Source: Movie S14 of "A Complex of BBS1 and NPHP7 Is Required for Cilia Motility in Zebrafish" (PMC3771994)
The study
The authors knock down bbs1 and nphp7.2, zebrafish versions of genes linked to the human ciliopathies Bardet-Biedl syndrome and nephronophthisis, by injecting morpholinos (MO) into 1-cell embryos. They then examine the embryos, including the kidney (pronephros) and its cilia.

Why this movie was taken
It is a control in the set comparing single and combined knockdowns. The embryo received standard control MO (0.3 mM, the same total dose as the other groups); the methods say all MOs were co-injected with p53 MO. It shows the posterior part of the pronephric tubule in a live embryo of the Tg(βact:Arl13b-GFP) line at 55 hpf, in which cilia are labelled with GFP (shown here as white on black). The embryo was embedded in agarose and treated with BDM to remove interference from blood flow. Single-panel confocal movie, acquired at 30 frames per second and replayed in real time; no clock is printed. Scale bar 10 µm.

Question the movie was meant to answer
What do the cilia in this part of the tubule look like and do over time in a control-injected embryo, as a reference for the knockdown embryos?

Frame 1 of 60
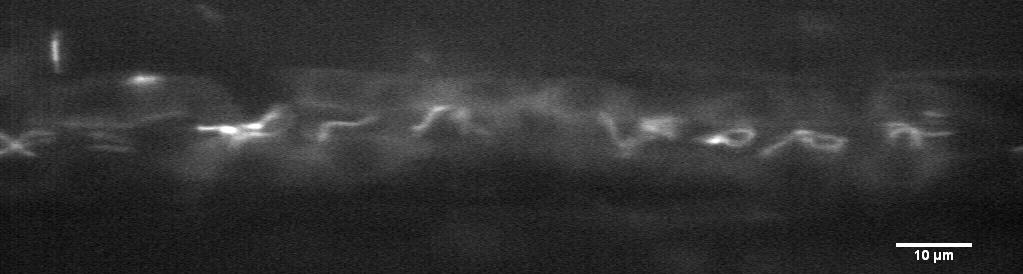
The posterior pronephric tubule is a narrow epithelial tube that carries filtrate from the glomerulus toward the cloaca. In zebrafish generally, its cells here mostly bear a single motile cilium projecting into the lumen, while multiciliated cells lie mainly further forward. Dynein motors slide the axoneme's microtubule doublets, and the resulting bends travel along each cilium and help push fluid down the tube; failed cilia are often followed by tubule dilation and cysts. Arl13b-GFP marks the ciliary membrane, so it reports shape and movement rather than flow. This control embryo sets the baseline for asking whether losing bbs1, nphp7.2 or both alters cilia.

The tubule already carries well-formed cilia, strung along a slender common axis that probably follows the lumen. Several traceable cilia are roughly 6–10 µm long and are bent into waves, hooks and loops, as expected of cilia caught at different beat phases, although one frame cannot prove beating. In the close-up, at least two cilia seem to overlap, and their brightest patches are probably crossings or stretches lying in focus rather than swellings. Faint haze around them probably comes from GFP in the cell bodies and out-of-focus cilia. A short, straight cilium outside this axis probably belongs to a neighbouring tissue.

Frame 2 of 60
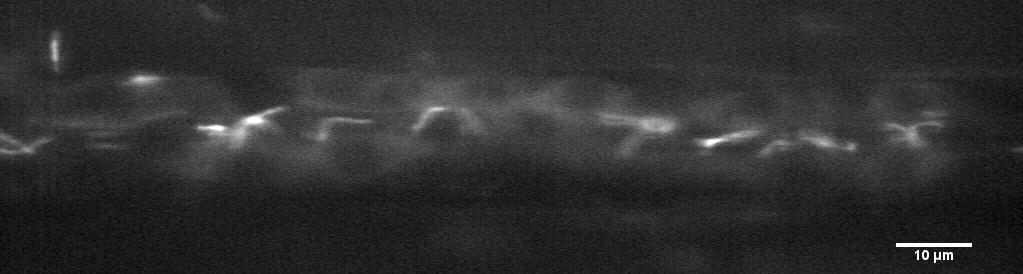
The tubule's cilia are actively bending: within one frame interval, about 33 ms, several take new shapes. One looped cilium becomes a nearly straight, oblique rod, its neighbour's loop flattens, and a V-shaped one further along now lies mostly along the tube. In the bright overlapping pair, the outer segment swings and sharpens while the opposite end stays put, perhaps near an anchored base. The straight cilium outside the tubule does not move, so tissue drift cannot explain the changes, and BDM makes a passive pulse from blood flow unlikely. Dynein-driven bending is the likely cause.

The nearby hooked cilium and the arched one change much less. They may be slower, or sampled at a similar beat phase: pronephric cilia in other zebrafish work beat at tens of hertz, so one interval could span much of a cycle or more. Beat frequency and wave direction therefore cannot be read from this pair, and a closed loop may open partly because the cilium rotates relative to the focal plane.

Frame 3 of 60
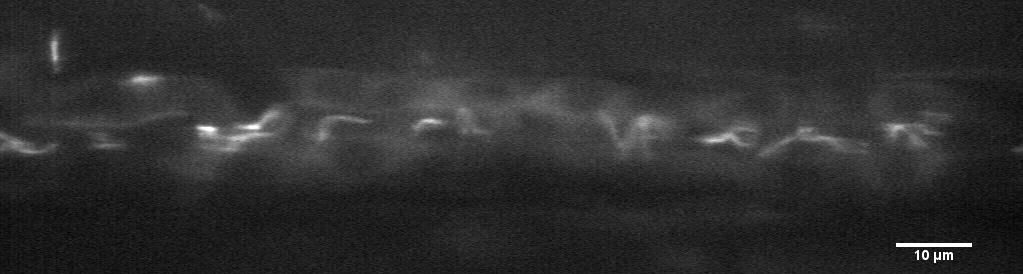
The cilia keep beating, and one that looked slow now joins in: the arched cilium, nearly unchanged over the previous interval, loses its crown and appears as a short curved stretch beside a separate hook. Its earlier stillness was therefore probably a matter of sampled beat phase, although the arch could also have been two neighbouring cilia. Further along, a nearly straight cilium with a loop at one end gives way to a V or W shape, as expected if dynein has bent the axoneme the other way.

In the bright cluster, one end again holds its place while the bright stretch running from it shortens from about 4 to 2.6 µm, strengthening the case for a base anchored in an epithelial cell. The cluster now shows a kinked upper strand and at least one lower strand, so it may hold more than two cilia, or a fast cilium caught at two positions during one exposure. The hooked cilium moves too, but gradually: the outer arm, level a frame ago, now droops, as if a bend is moving outward along it. Slow beating and phase matching are both possible. The straight cilium outside the tubule remains still.

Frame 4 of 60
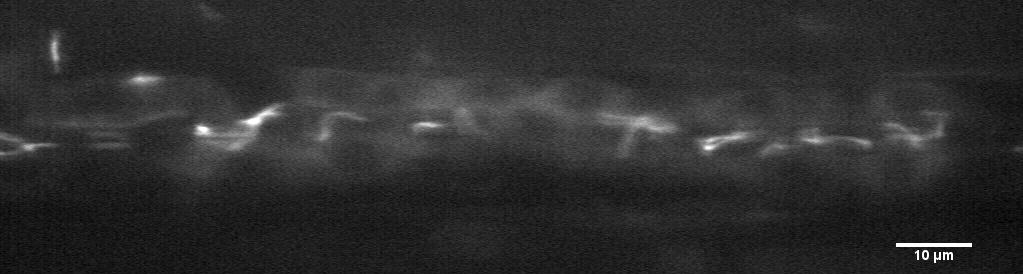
The cilia go on beating, and the cilium with the fixed end spot now bends almost entirely out of focus. Its bright stretch has drawn in toward that end over the last few frames, from a rod of about 5.5 µm at the start to a compact spot under 2 µm. An axoneme cannot shorten in 100 ms, so the outer part has probably turned along the focal axis. In the rest of the bright cluster, the kinked upper strand straightens into an oblique line while the lower strand loses its forward reach and curves up to meet it. A second bright spot mid-cluster could be another anchored base, but equally a crossing.

The V- or W-shaped cilium now looks like a bar with a leg. Because an axoneme does not normally branch, my reading of it as one cilium was probably too simple: two cilia may overlap, or one may have been caught at two positions within an exposure. The tent-shaped cilium beyond has flattened and appears broken, probably because part of it has left focus, while the cilia at the far end spread into a hook.

The hooked cilium's arm droops further, so it is bending, only more gradually than its neighbours. Beating near a multiple of the frame rate would look the same as a slow beat.

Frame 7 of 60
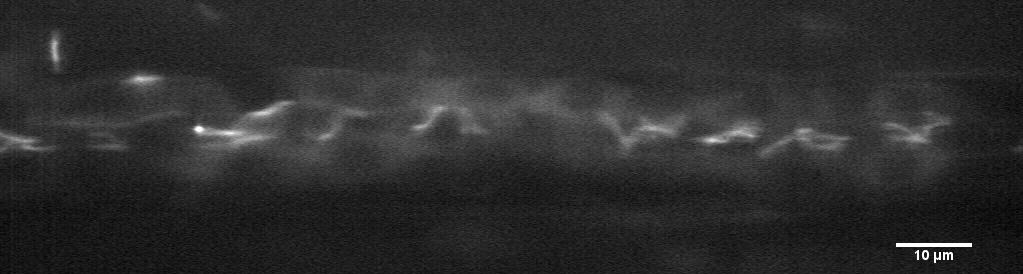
The cilia now show rhythmic beating, since several return to nearly the same shape every second frame. The V-shaped group becomes a bar with legs and then a V again, its neighbour and the tent-shaped cilium alternate at the same pace, and the bright cluster splits into separate strands, merges and splits again. A repeat every 67 ms or so fits dynein-driven beating near 15 Hz, but undersampling would make 45 Hz look the same. My earlier view that each cilium follows its own course was too strong: these ones share a similar apparent rhythm, though that does not prove coordination.

In the cluster, the end spot holds its place and stays compact, with only a dim shaft leading from it, while the mid-cluster spot disappears as the strands part. Only the end still looks like an anchored base; the inner spot was probably a crossing.

The hooked cilium's bend continues outward, leaving a shallow S. Its gradual change fits either slow bending or beating near a multiple of the frame rate.

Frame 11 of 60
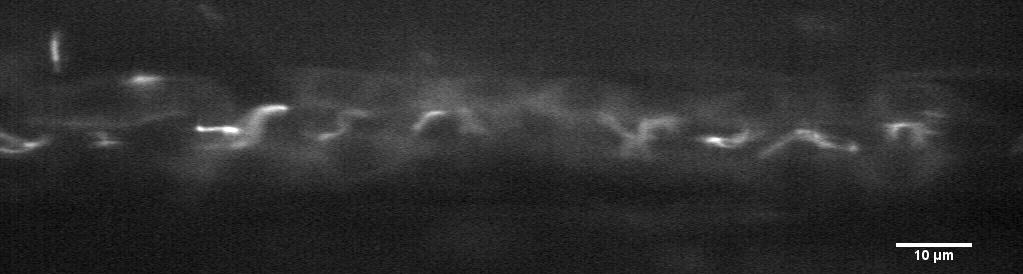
The cilia keep beating, but the shared two-frame rhythm is breaking down. The tent-shaped cilium still alternates between a continuous and a broken outline, whereas the bright cluster joins into one step-like line, splits, stays split for a second frame and then rearranges. Its neighbours toward the far end also return with altered shapes, including a ring and an arch. Their beats have probably drifted relative to the sampling, and perhaps to each other, so my roughly 15 Hz figure was too firm and the common rhythm looks less like coordination.

The cluster now resolves better into two cilia. One runs straight from the fixed end spot. After several frames as a spot with a dim shaft, it shows a bright rod of about 5 µm again, probably because that stretch has bent back into the focal plane. The other sweeps up in an S, its lower part trailing beneath the first, so it probably has its own base in another cell, out of focus.

The formerly hooked cilium stays a shallow S and the arched one mostly keeps its arch, so slow bending and phase matching both remain possible.

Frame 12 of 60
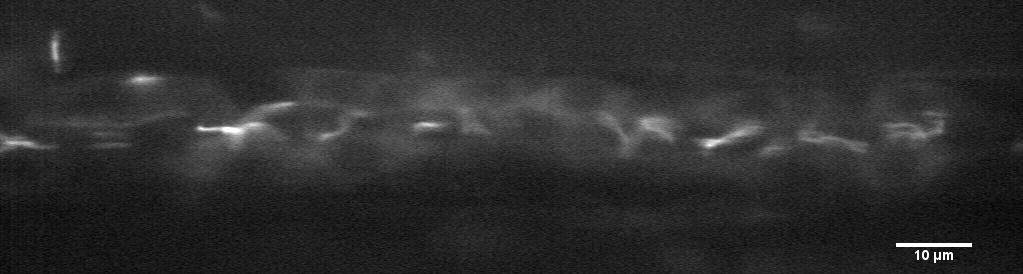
The cilia pass into another phase of bending within about 33 ms, and the clearest change is in the cilium between the V-shaped group and the tent-shaped one. Its upturned trough straightens into an oblique rod while its bright end holds nearly the same place. That end is probably close to a base anchored in an epithelial cell, with dynein sliding having straightened the outer axoneme; some rotation toward the focal plane could add to the effect.

The tent-shaped cilium flattens and looks broken again, so its alternation persists. In the bright cluster, the straight cilium keeps its end spot while its partner's S relaxes into a shallow slope.

The arched cilium was probably two neighbours, contrary to my earlier single-cilium reading: one stretch flattens into a short bar while the other hardly moves. The shallow S beside it still barely changes, so slow bending and phase matching remain unresolved.

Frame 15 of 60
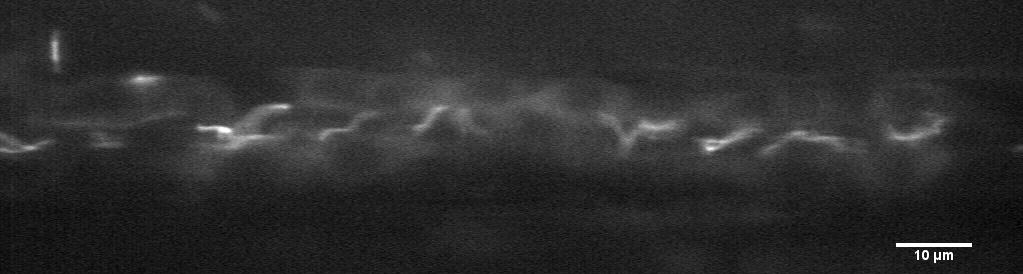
The cilia keep beating, and the one between the V-shaped group and the tent-shaped cilium shows it best: its rod bows into an arch, reverses into a trough, then nearly regains its oblique form after about 100 ms. Its bright end stays put throughout, supporting an anchored base, while the reversal fits dynein bending the axoneme alternately each way. The tent-shaped cilium still alternates every second frame, so neighbours differ in apparent rhythm, although undersampling hides their true frequencies.

In the bright cluster, the upper strand's far end barely moves while the rest joins, parts from and rejoins its neighbour, blurring more toward the lower side. I earlier placed this cilium's base out of focus below; the steady upper end is now the better candidate, probably anchored in the opposite wall.

The flattened half of the arched pair rises steadily over the three frames while its partner changes little. The shallow S is changing as well: its inner end turns up into a small corner and its middle levels, giving a step, as if a new bend is starting near its base. Slow bending and phase matching remain unresolved.

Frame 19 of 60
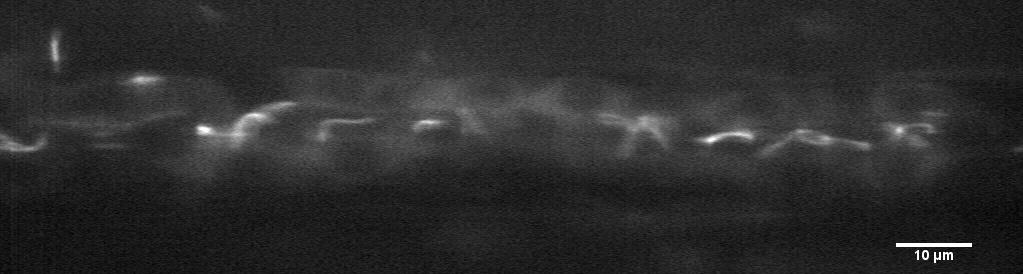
The cilium between the V-shaped group and the tent-shaped one now shows a steady beat cycle: its oblique form gives way to an arch, then a flatter wave, and returns after 100 ms before arching again. The same three-frame repeat began before this interval, so its dynein-driven bending is regular, at an apparent 10 Hz (undersampling could hide 20, 40 or 50 Hz). The tent-shaped cilium still alternates every two frames, so these neighbours probably beat at different true frequencies, without a shared stroke.

In the bright cluster, the upper end again stays anchored while the shaft smears and its link to the lower strand opens and closes. The straight cilium's bright stretch draws in toward its fixed end and becomes a compact spot, as it did about 15 frames earlier, so this out-of-focus bending repeats.

The arched pair's mobile half flattens progressively into a short bar. The former shallow S passes through its step and rises into the upright hook with a level arm that it had at the start, about 0.6 s ago. It therefore runs through a repeating beat, with its bend seeming to form near the inner end and move outward. The apparent rate is near 1.7 Hz, but a fast beat close to a multiple of the frame rate would look alike.

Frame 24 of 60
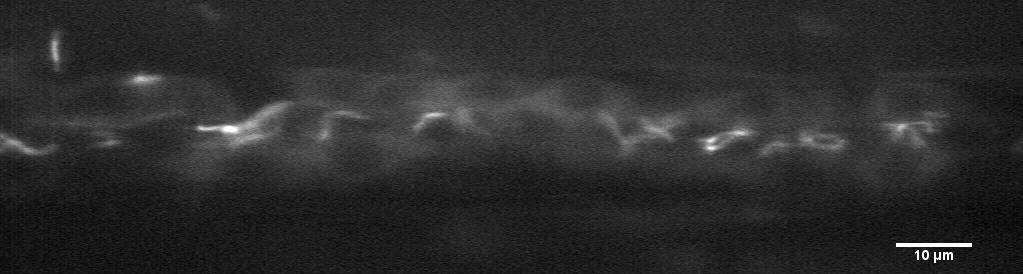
The control tubule's cilia keep beating regularly, and one in the bright cluster shows how far it can reach. From its anchored end spot, a long, gently downcurving line unfolds over about 67 ms and holds a similar shape for another frame; then the inner stretch brightens back into a rod and the cluster kinks. Its re-extension confirms that this cilium had bent out of focus rather than shortened. The line spans roughly 15 µm, so my 6–10 µm range may be too low, unless part of it belongs to a second cilium. The upper strand's far end stays nearly fixed until it draws back by about 1 µm in the last frame.

The V-shaped group, tent-shaped cilium and far-end group all alternate every two frames, so I overstated the breakdown of that rhythm. Between them, the three-frame beater repeats again, fitting separately driven axonemes with different beat rates.

The flattened short bar rises over several frames into an arch continuous with its partner, reopening the single-cilium reading, and has begun to fall again. The hooked cilium's arm droops as it did after the start, so its second cycle follows the order of the first.

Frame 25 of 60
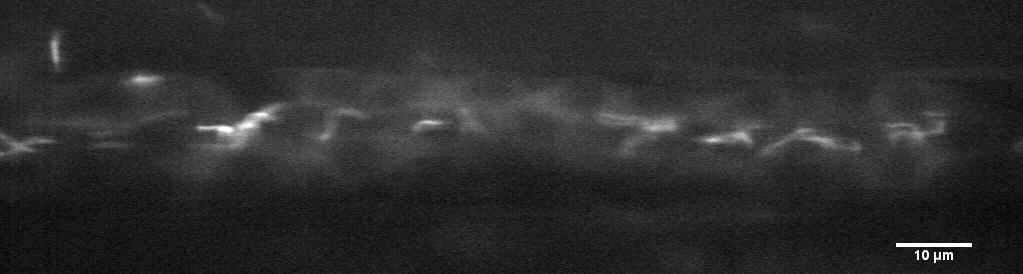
The control tubule's cilia move into the opposite phase of their beat within about 33 ms. The V-shaped group becomes a bar with a leg, the tent-shaped cilium regains its continuous outline and the far-end group rearranges, so the two-frame alternation persists.

Between them, the three-frame beater's forked end closes. Of two bright spots about 1 µm apart, the upper stays nearly in place while the lower disappears, and the opposite end gains a downward bend. The upper spot still fits an anchored base; the lower strand could be a second cilium, a limb curling back, or the same axoneme caught twice during one exposure.

The arch nearer the bright cluster drops straight to a short bar, separate from its oblique partner. This favours two cilia again, and a fall this abrupt shows that the mobile one is not simply a slow bender. The hooked cilium loosens slightly toward its S, continuing its more gradual cycle.

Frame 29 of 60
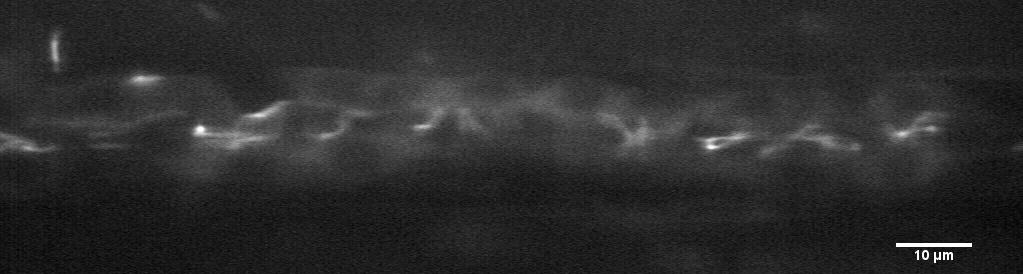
The control tubule's cilia keep beating, and the one with the fixed end spot swings smoothly toward the focal axis: its in-focus stretch falls from roughly 5 µm to a compact spot over about 130 ms, as its upper neighbour separates from it. Out-of-plane bending still explains this better than shortening. This is the third such collapse, about 15 and then 10 frames apart, so the apparent repeat is an uneven 2–3 Hz. Each time the bright stretch draws in toward the fixed end, whereas bends in most cilia travel from base to tip. A fast beat slightly below a multiple of the frame rate would look reversed in this way, which favours undersampling over a slow beat, though focus changes make that inference weak. The upper strand's far end shifts by about 1 µm, making it a less certain base than I implied.

The tent-shaped cilium still alternates roughly every two frames, but the V-shaped and far-end groups no longer do so clearly, so their rhythm was looser than I last said. Between them, the three-frame beater closes into a ring, straightens, arches and forks, consistent with a limb curling back.

The arched pair's mobile half stays low for about 100 ms, then lifts within one interval. The hooked cilium has relaxed into its shallow S for a second time.

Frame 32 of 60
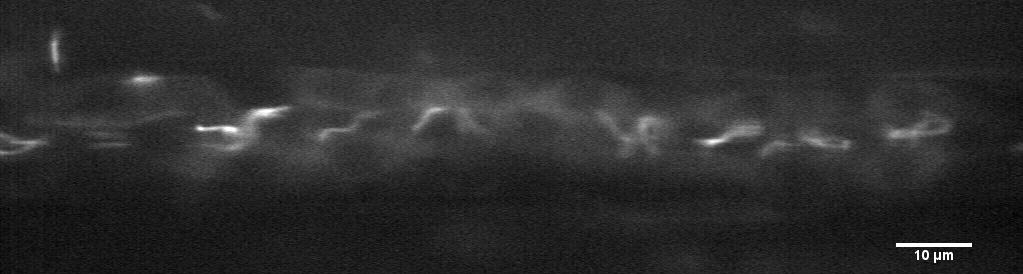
The cilia keep beating, and the bright cluster now separates into two with different apparent rhythms. The cilium with the fixed end spot stays compact for one more frame, then extends within about 33 ms into a straight rod of roughly 5 µm and holds it. This is its third such return into the focal plane, supporting a slow or phase-drifting repeat. Its partner alternates every two frames between separate upper and lower strands and a joined line, ending as a continuous S of about 12 µm that passes beneath the rod. The two strands are therefore probably parts of one axoneme crossing the focal plane, and the 15 µm line I described earlier probably included some of this partner.

The tent-shaped cilium also alternates every two frames. The three-frame beater now looks similar two frames apart, so I called its rhythm too steady. The arched pair's mobile half lifts and holds. The shallow S turns up at its inner end into a step, the same order as in its first cycle.

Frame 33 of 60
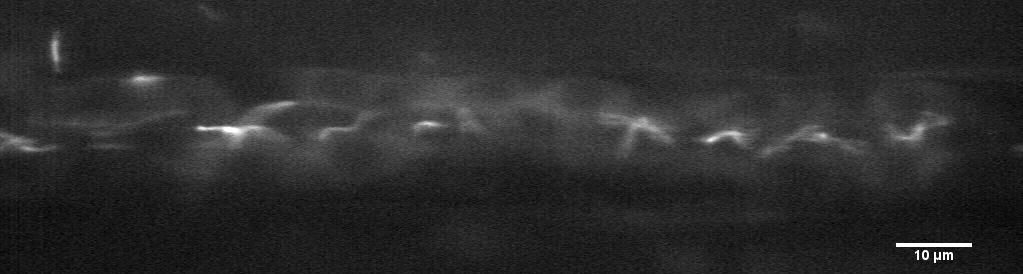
The control tubule's cilia pass into another beat phase, and the cilium with the fixed end spot extends further from its presumed base. Its roughly 5 µm rod stays in place while a fainter outer limb appears beyond it, curving down to a total reach of about 12 µm, probably as the outer axoneme bends into the focal plane. The partner's upper strand is visible separately above this line, so I was too quick to blame the partner for part of the earlier 15 µm line. The partner's swinging lower limb could still supply the fainter part, because that limb has just collapsed from a long sweep to a smeared wedge beneath the rod. The partner's far end shifts by about 1 µm again and remains an uncertain base.

The V-shaped group becomes a bar with a leg, the tent-shaped cilium regains its continuous outline and the forked beater arches. The arched pair's mobile half drops abruptly to a bar beside its steadier partner, further favouring two cilia. The shallow S barely changes.

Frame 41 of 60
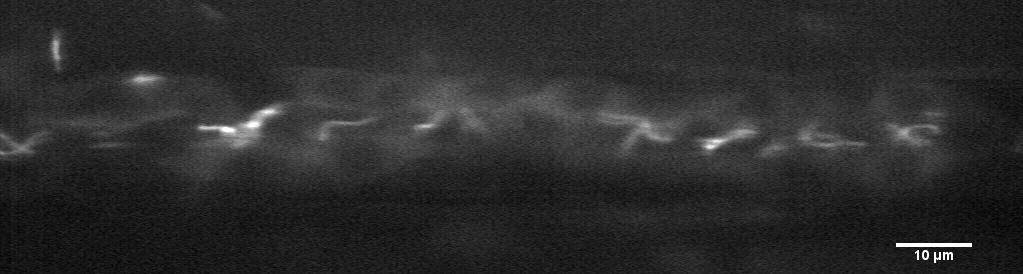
The control tubule's cilia keep beating regularly, and the forked beater between the V-shaped group and the tent-shaped cilium shows this best. It runs through arch, trough and oblique fork, with each form returning after three frames, so I was too quick to doubt its rhythm; the apparent rate is again about 10 Hz. The tent-shaped cilium no longer alternates cleanly every two frames, probably because its beat has drifted against the sampling.

The arched pair's mobile half stays low, lifts, holds for at least 67 ms, drops and begins rising again. Its drops now recur about every six to eight frames, so this is probably a repeating beat: either truly near 4 Hz or a faster one undersampled. Each rise takes several frames and each drop about one.

In the bright cluster, the rod from the fixed end spot stays extended while its partner smears, then becomes a compact step. The partner's far end has receded by roughly 2 µm, further weakening it as an anchored base. The hooked cilium has lingered in its step for about 200 ms, much longer than in its first cycle, so its apparent rate is falling.

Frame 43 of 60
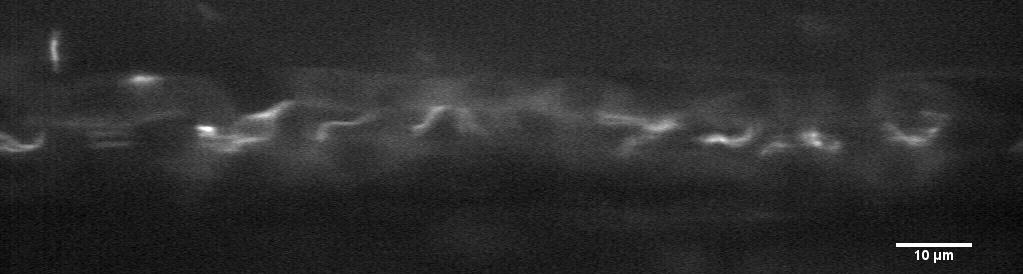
The bright cluster's cilia swing apart as their bends move on. The cilium with the fixed end spot loses most of its in-focus rod, from roughly 5 µm to a compact spot of about 2–3 µm over 67 ms, while its base end stays put. This fourth such collapse again fits the outer axoneme leaving the focal plane. It comes about 15 frames after the last one, against 15 and then 10 frames for the earlier gaps, so the cilium repeats the same sequence at an uneven apparent rate. Its partner first joins it along a low link, then separates into upper and lower strands, and the partner's far end moves back outward by 1–2 µm, more like a moving axoneme than an anchor.

The forked beater goes from fork to arch to trough, keeping its three-frame order, while the V-shaped group returns to its bar with a leg after two frames. These neighbours therefore still show different apparent rhythms. The arched pair's mobile half completes its rise, as its repeating beat predicted, and the hooked cilium still lingers in its step.

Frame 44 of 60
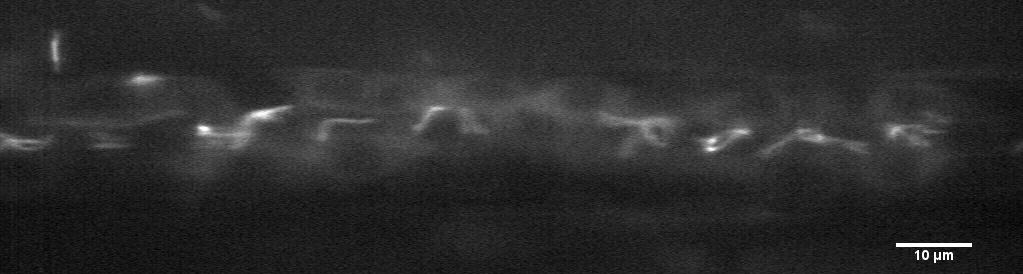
The control tubule's cilia enter another beat phase within about 33 ms, and the forked beater keeps its order: its trough straightens into an oblique fork, with two bright spots about 1 µm apart at the presumed basal end. Another three-frame cycle is thus complete, as expected of regular dynein-driven bending.

Its tent-shaped neighbour regains a continuous outline as a separate short bar and a compact knot become two sloping limbs spanning about 14 µm. The crest is split into two strands that overlap for a few micrometres, so I was probably too simple in treating the tent as one cilium; two cilia from neighbouring cells may meet there, although one looped axoneme could look similar.

In the bright cluster, a line again joins the fixed end spot to the upper strand. The collapsed rod may already be extending, or its partner's lower strand may have swung up to meet it. The arched pair's mobile half holds its raised position. The hooked cilium at last leaves its step and regains the level-armed hook, about 25 frames after it last did so, compared with 18 frames for its first cycle. Its order is the same each time but its apparent rate has fallen.

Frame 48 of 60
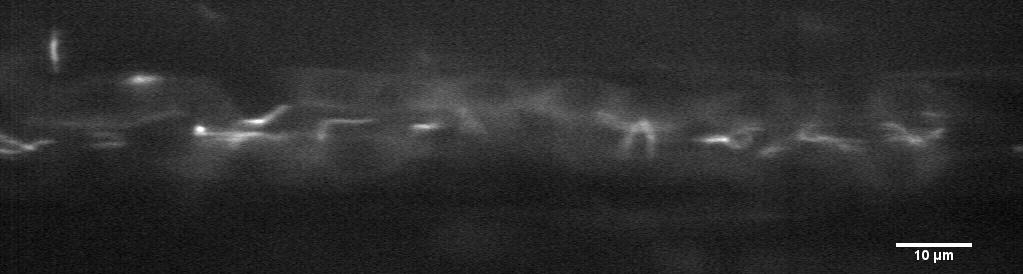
The control tubule's cilia keep beating, and the bright cluster again parts and joins every second frame: the upper strand separates, meets the shaft from the fixed end spot, then separates again. At the last separation, a line about 12 µm long runs from the spot under the upper strand. The spot itself stays compact and in place throughout, its shaft dim, so the cilium dwells in its out-of-focus phase longer than in the previous cycle. The partner's fast lower limb probably supplies the outer part of the line.

The forked beater departs from its three-frame order, going from fork to flattened line, ring, nearly straight line and partly looped bar. I therefore made its rhythm sound too fixed; its dynein-driven beat may have changed rate, or a second, overlapping cilium may alter the outline. The tent-shaped group resumes a roughly two-frame alternation, though its last outline is less continuous.

The arched pair's mobile half stays raised for about 67 ms, then drops within one interval. This comes eight frames after its last drop, strengthening the case for a repeating beat. The hooked cilium holds its level-armed hook almost unchanged.

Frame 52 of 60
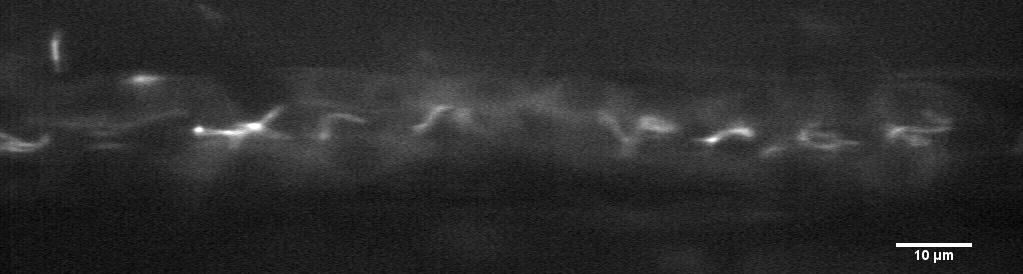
The control tubule's cilia keep beating, and the forked beater's rhythm is in a faltering phase. Its looped bar gives way to an oblique line, a similar bar returns, then an oblique line with a forked basal end, and finally a smooth arch. Shapes thus nearly repeat after two frames rather than three, as they did about 20 frames ago, so the beater seems to switch between the two repeats. Its beat rate may waver, or a second cilium may overlap it. The tent-shaped group still roughly alternates between continuous and broken outlines.

The V-shaped group passes from a bar with a leg to a Y and then a smeared patch above a V. At least two cilia probably overlap here, with one moving substantially during each exposure.

In the bright cluster, parting and joining continue until the last frame, when the line from the fixed spot meets the upper strand and runs on beyond it, favouring two crossing cilia.

The arched pair's mobile half rises over about 67 ms and stays up, as expected after its drop. The hooked cilium's arm begins to droop, the next step in its cycle, but more slowly than before.

